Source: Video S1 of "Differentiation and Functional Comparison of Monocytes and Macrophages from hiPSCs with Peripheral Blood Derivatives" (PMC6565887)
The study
The authors set up a protocol to make monocytes and macrophages from human induced pluripotent stem cells (hiPSCs) and compare them with cells from peripheral blood. The cells are taken through a mesoderm stage (days 0-2) and an endothelial induction stage (days 2-5). From day 5 they receive VEGF, bFGF, SCF, IL-6, IL-3 and TPO, meant to induce hematopoietic progenitors; this medium is refreshed on day 7.

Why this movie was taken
It is part of the basic description of the protocol, covering the days spent in the hematopoietic factors. Line LU83 (reprogrammed from blood erythroblasts) is filmed in a Matrigel-coated culture from day 7 to day 9. Single panel, greyscale transmitted light, no fluorescent marker; cell types are not labelled in the frames. One frame every 40 min, about 50 h in total by the caption, played at 15 frames/s; no clock is described. Scale bar 200 µm.

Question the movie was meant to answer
Do the shape, number, attachment and arrangement of cells in the culture change over these two days, and if so where and how?

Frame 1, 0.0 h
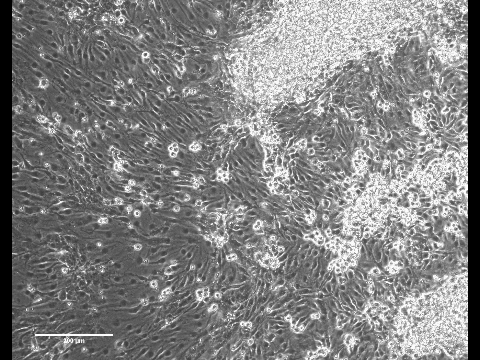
By day 7 this hiPSC culture has become a mixed tissue: a spread, attached layer, two compact colonies that remain thick, and round cells already gathering on top. No marker is present, so identities rest on shape and on the protocol. The flat, spindle-shaped cells, lying side by side in aligned streams, are probably endothelial and other mesoderm-derived stromal cells that moved out from the colonies. The colonies, one above and one in the lower corner, are too dense to resolve single cells and are probably multilayered. Between them lies a different structure, a patchy mass of tight round-cell clusters with spindle cells showing through.

In embryos and in other pluripotent cultures, some specialised (hemogenic) endothelial cells lose their junctions, round up and detach as blood progenitors; in a similar defined culture, floating round hematopoietic cells are numerous by day 6, and hematopoietic cytokines raise the yield (PMC4263995). The movie asks whether such rounding, release and expansion occur over the next two days, and where.

The process may have begun before filming: round cells sit singly and in grape-like groups, most densely in the patchy mass and along a strand below the upper colony, and sparsely over the open layer. Around the strand, many bright-rimmed cells are still elongated, as expected if they are loosening from the layer. Groups suggest local division or budding, but mitotic or dying cells also round up, so one frame cannot tell these apart. Far from the colonies, a speckled mesh of fine bright processes lies in the open layer.

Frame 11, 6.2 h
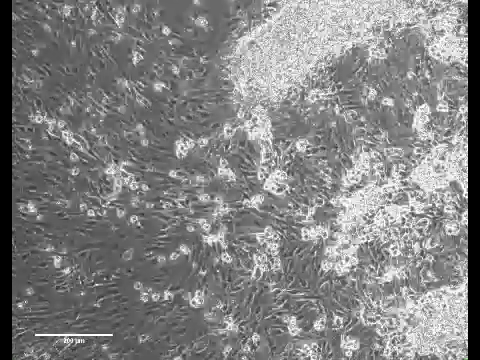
The round cells are behaving as a loosely held population on an attached layer: they persist and regroup, but there is no clear wave of new release in these six hours. One isolated round cell over the open layer stays rounded and nearly in place throughout, too long for ordinary mitotic rounding, usually about an hour. That favours a lasting rounded state for this cell, though a blood progenitor and a dying cell remain possible.

Two separate grape-like groups below the upper colony draw together until they touch and look like one larger cluster, while another group farther into the layer appears to loosen into a short row. Clusters can therefore grow by meeting as well as by division, which weakens my earlier inference that each marks one site of origin. Weak adhesion, crawling or drag from the moving layer could all bring them together.

The upper colony does not hold its outline: its lower flank draws back by about 40 µm by 6.2 h, exposing spindle cells, while its outer flank stays put. Contraction of the colony or rearrangement of its cells could do this. The spindle cells remain aligned; the blank patches among them are compression, not evidence of cell loss.

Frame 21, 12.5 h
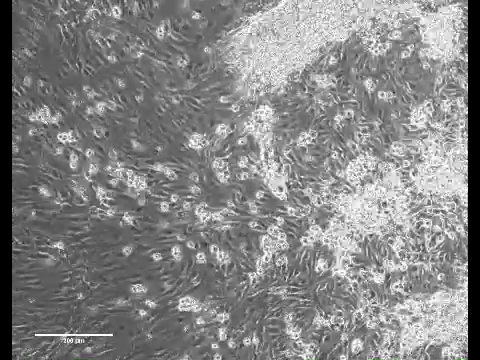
The round cells become modestly more numerous and more separate, as expected if blood-like cells are slowly accumulating rather than leaving in one burst. Meanwhile the upper colony's lower flank keeps withdrawing, to about 80 µm from its starting line by 12.5 h. The strand below it keeps its place and increasingly resolves into packed round cells, so a gap opens between the two: the colony leaves the strand behind. Late in the interval, several single round cells appear just beside the strand where few were visible about an hour earlier. They probably crawled or were shed from it, though rounding up or dividing in place is equally possible at 40 min per frame, and no single release can be followed.

Farther out, round cells strung along a long, thin process gather into two compact groups, while a row lower down breaks up and regroups, so contacts remain loose and reversible. The spindle layer stays confluent and aligned beneath them: no gaps open where round cells appear, so any detachment is sparse or quickly covered by neighbours.

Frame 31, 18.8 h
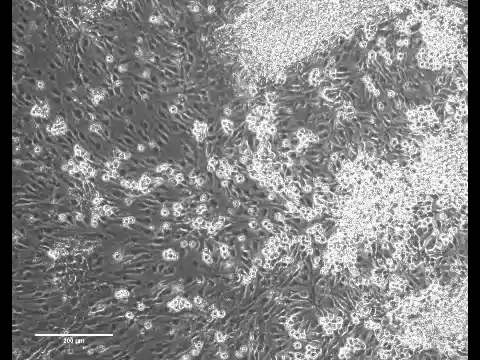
The round, blood-like cells are accumulating most strongly between the strand and the neighbouring round-cell mass. The strand broadens and extends until, by 18.8 h, round cells nearly bridge it to the mass, whose patches are also joining up. The final frame is sharper, which exaggerates the increase, but the bridge was already filling in by about 16 h. Local division and shedding from the strand, the mass or the layer could all contribute.

Over the open layer, assembly by meeting is clearer: a single cell closes on a nearby group and joins it by about 15.6 h, and they stay together. Scattered cells farther out gather at about the same time, then loosen into a branching chain, consistent with motile, weakly adhesive cells.

The upper colony changes shape. Its lower flank has withdrawn about 100 µm since 0 h, while its outer flank has spread the other way, some 80 µm since 9.4 h, as a speckled fringe. It is therefore probably rearranging or moving outward, not simply shrinking.

The fine mesh far from the colonies is still where it lay at 0 h; it looks larger only when the image sharpens at 18.8 h, so it gives no evidence of new cell death.

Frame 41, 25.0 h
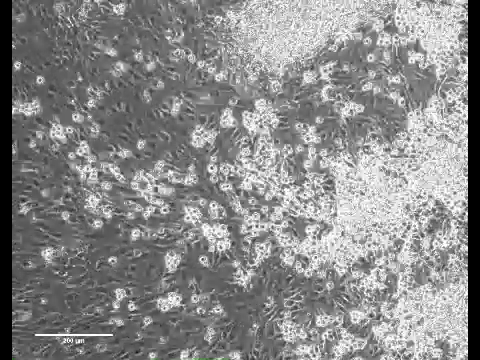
The round, blood-like cells keep accumulating fastest beside the dense round-cell mass. By about 21.9 h they fill much of the space between it and the strand, so its edge now grades into a field of loose cells. Division and shedding from nearby cells remain the likely sources. Late on, by 23.8 h, single round cells also dot the layer along the outer flank of the upper colony, where few had been evident; arrival, local rounding and clearer focus could each contribute.

Over the open layer, a loose chain below the strand gathers into a compact cluster between 21.9 and 25.0 h, another case of growth by meeting. Farther out, one group shifts some 35 µm away from a neighbouring group that barely moves, which argues against broad layer drag and favours cells moving, or being carried, locally.

The fine mesh keeps its place beside a small group of round cells that sits at its edge. Attached processes fit this better than debris, which would be expected to drift.

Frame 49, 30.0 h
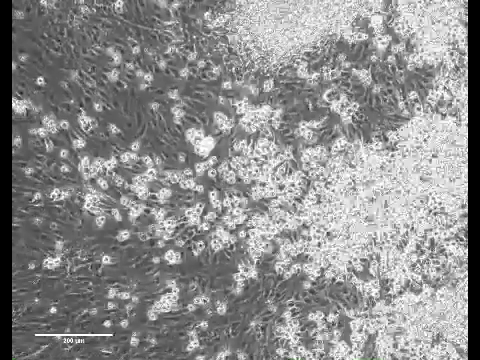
The round, blood-like population keeps growing, and the dense mass now merges with the field of cells below the upper colony. Round cells also become denser over the neighbouring layer, so accumulation is no longer confined to the margin. Division and release both remain possible.

Beside this field, one grape-like group changes stepwise. It is compact at 26.9 h, abruptly larger at 27.5 h, still resolvable as individual cells at 28.1 h, then tight and very bright by 29.4 h. Division is unlikely to enlarge it this much in 40 minutes, so neighbouring cells probably joined it; a short column of cells just below it at 26.9 h is the likeliest source. The later tightening suggests stronger contact or piling into several layers; clumping of dying cells is also possible.

Spindle cells remain continuous beneath, curving around the field along a lane with few round cells. Nearer the upper colony, the ground its lower flank has vacated also stays thinly populated, so round cells do not simply fill every open surface.

The fine mesh is sharp again at 28.1 h in the same place, which favours attached processes.

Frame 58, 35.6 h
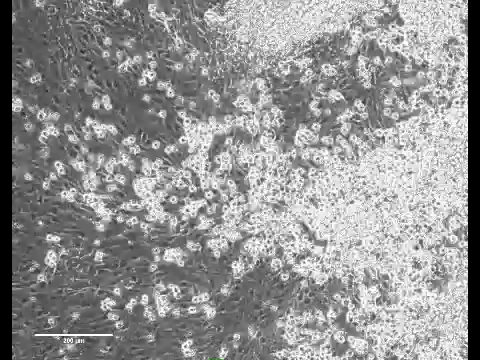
The round, blood-like cells are still increasing, but the clearest change is in how they hold together: tight clusters come apart as readily as they form. The very bright group from the last interval stays compact until about 32.5 h, broadens by 33.8 h into the neighbouring field, and by 35.6 h is an arc of separately resolvable cells. That weakens the dying-clump reading, since dying aggregates would not be expected to loosen into intact-looking round cells. A second dense group gathers within the field by 31.2 h and has loosened by 33.8 h, while an elongated group over the open layer splits into scattered cells between 32.5 and 35.0 h. Weak, reversible adhesion between motile cells probably explains this.

More single round cells now dot the lane between the upper colony and the dense round-cell mass, through local production or spread from the margins. By 35.0 h a narrow slit opens near the edge of that mass, perhaps where piled cells parted. The spindle layer elsewhere remains continuous.

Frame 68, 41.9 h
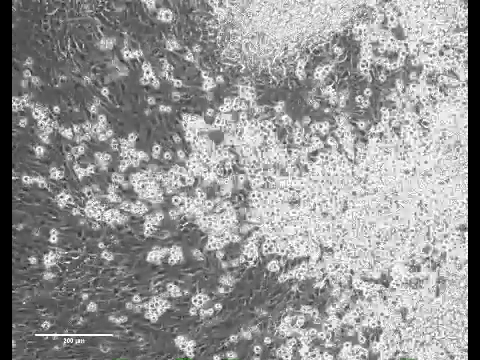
The round, blood-like cells have now packed the ground between the strand and the dense mass so closely that the edge between mass and field is hard to place. The arc of separate cells from the last note encloses a bare pocket at 35.6 h, which is mostly filled by 38.8 h. A cleft reopens there at 40.6 h and by 41.9 h has rounded into a pocket some 35 µm across, so the cells are still shifting against one another. The slit near the edge of the mass is gone by 37.5 h, which fits loose cells parting rather than lasting damage.

The lane below the upper colony narrows from the side of the mass but keeps its spindle cells. This points to spread or production at that margin, though division among the loose cells could equally supply the increase.

Over the open layer, scattered cells gather into grape-like clusters by 41.9 h, probably by meeting. The fine mesh far from the colonies is seen repeatedly in place, favouring attached processes over drifting debris.

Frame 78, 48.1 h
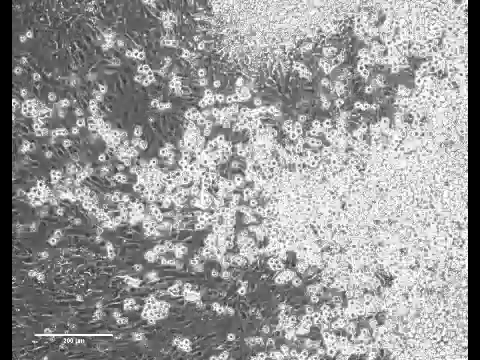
The round, blood-like population now divides into a packed carpet and a looser field beside it. In the sharp frame at 46.9 h, the carpet resolves into closely spaced round cells far from its edge, so most of this bright area is a sheet of loose cells, grown from the patchy mass of clusters seen at 0 h. Whether spindle cells or a thicker colony lie beneath it cannot be seen. From 46.2 h pockets open in the field and spindle cells show through, making the carpet's edge recognisable. The lane below the upper colony also persists, with a bare patch clearing at its far end by 48.1 h, so loose cells can withdraw as well as advance.

Over the open layer, scattered cells gather into a diagonal band by 46.2 h that is still present at 48.1 h. The cells may be following the aligned spindle cells beneath, though chance meeting and weak adhesion would suffice. One compact cluster nearby persists while others loosen. The fine mesh remains in place, favouring attached processes.

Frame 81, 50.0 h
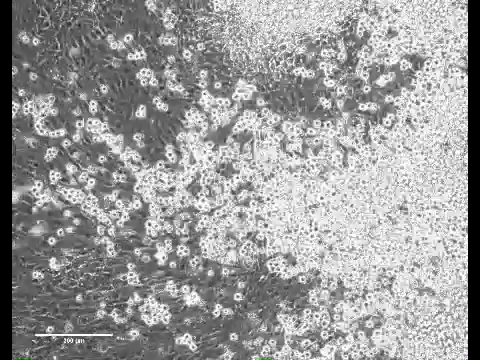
The round, blood-like cells are still rearranging faster than the population visibly grows. The narrow gap beside the carpet at 48.1 h has largely closed by 49.4 h. In contrast, the pocket near the former strand stays at one site and only changes outline, lying open as a diagonal at 50.0 h; round cells may hold less well there, or chance may keep it open. Over the open layer, a row of round cells below the field at 48.8 h separates into smaller groups by 50.0 h, whereas the diagonal band and one compact cluster persist. Contacts therefore vary in duration, probably through weak adhesion between motile cells.

The lane below the upper colony and the spindle layer remain, as does the fine mesh.

Across the two days, round cells clearly increased above a lasting attached layer: their dense cover rose from about a quarter to nearly nine-tenths of the ground around and below the strand, and from about 3% to 30% of the open layer. This fits hematopoietic progenitors being produced and expanding under the cytokines, but the movie alone cannot establish their identity or separate release from division.

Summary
The culture works as two layers: attached spindle cells, probably endothelial and stromal, and loose round cells, probably hematopoietic progenitors, that collect above them. At 0 h round cells are already present, singly, in small groups, along a strand below the upper colony and in a patchy mass of tight clusters. Their cover changes little for about 10 h and is only modestly higher at 12.5 h. From 18.8 to 30.0 h they fill the ground between strand and mass; by 41.9 h they form a near-continuous carpet, which persists at 50.0 h. Clusters repeatedly meet, tighten and loosen, as expected of motile, weakly adhesive cells. The spindle layer stays aligned wherever it can be seen, while the upper colony changes shape. Shedding, division and arrival could each feed the increase; 40-minute sampling does not separate them. In a similar defined culture, round floating hematopoietic cells are numerous by day 6 and CD43+ cells expand to day 8 (PMC4263995), which fits but does not identify these cells.

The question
Partly answered. Number and arrangement clearly change: dense round-cell cover rises from about 26% to 88% of the ground around and below the strand and from about 3% to 32% of the open layer between 0.0 and 50.0 h. The densest cover is beside the strand and mass, but the relative rise is larger over the open layer. Scattered groups become a broad carpet. For shape, the balance shifts from a mostly spindle-shaped culture to one rich in round cells; bright-rimmed, still elongated cells around the strand at 0.0 h may be intermediates, but no single spindle cell was followed as it rounded up. Attachment is inferred: round cells regroup over a layer that stays in place, and bare pockets open and close, so they are loosely held, but floating was not tested. How they arise, and whether they are hematopoietic, remains unresolved.

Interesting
First, the upper colony moves its outline while the round cells accumulate elsewhere. Its lower flank draws back about 100 µm by 18.8 h and little further after 30 h, leaving the strand behind; its outer flank spreads some 80 µm the other way between 9.4 and 18.8 h. The ground it vacates stays thinly populated until about 30 h. Rearrangement or outward movement fits better than simple shrinkage. I am confident of the movement, not its cause. Live CD34, CD43 and VE-cadherin labelling with lineage tracing would show whether this colony is less hemogenic.

Second, round-cell clusters are reversible: one enlarges abruptly at 27.5 h, tightens by 29.4 h and is loose by 35.6 h. Clusters are therefore poor evidence of clonal origin. I am fairly sure; mixing differently coloured reporter lines and imaging every few minutes would settle it.

Third, local sites keep their character. A fine mesh far from the colonies is there from 0.0 to 50.0 h, so attached branching processes seem likelier than debris, with moderate confidence. A bare pocket near the strand recurs at 35.6, 41.9 and 46.2–50.0 h at about one place, perhaps because the layer there holds round cells poorly; chance is possible. Membrane, death and adhesion-molecule labels would distinguish these.

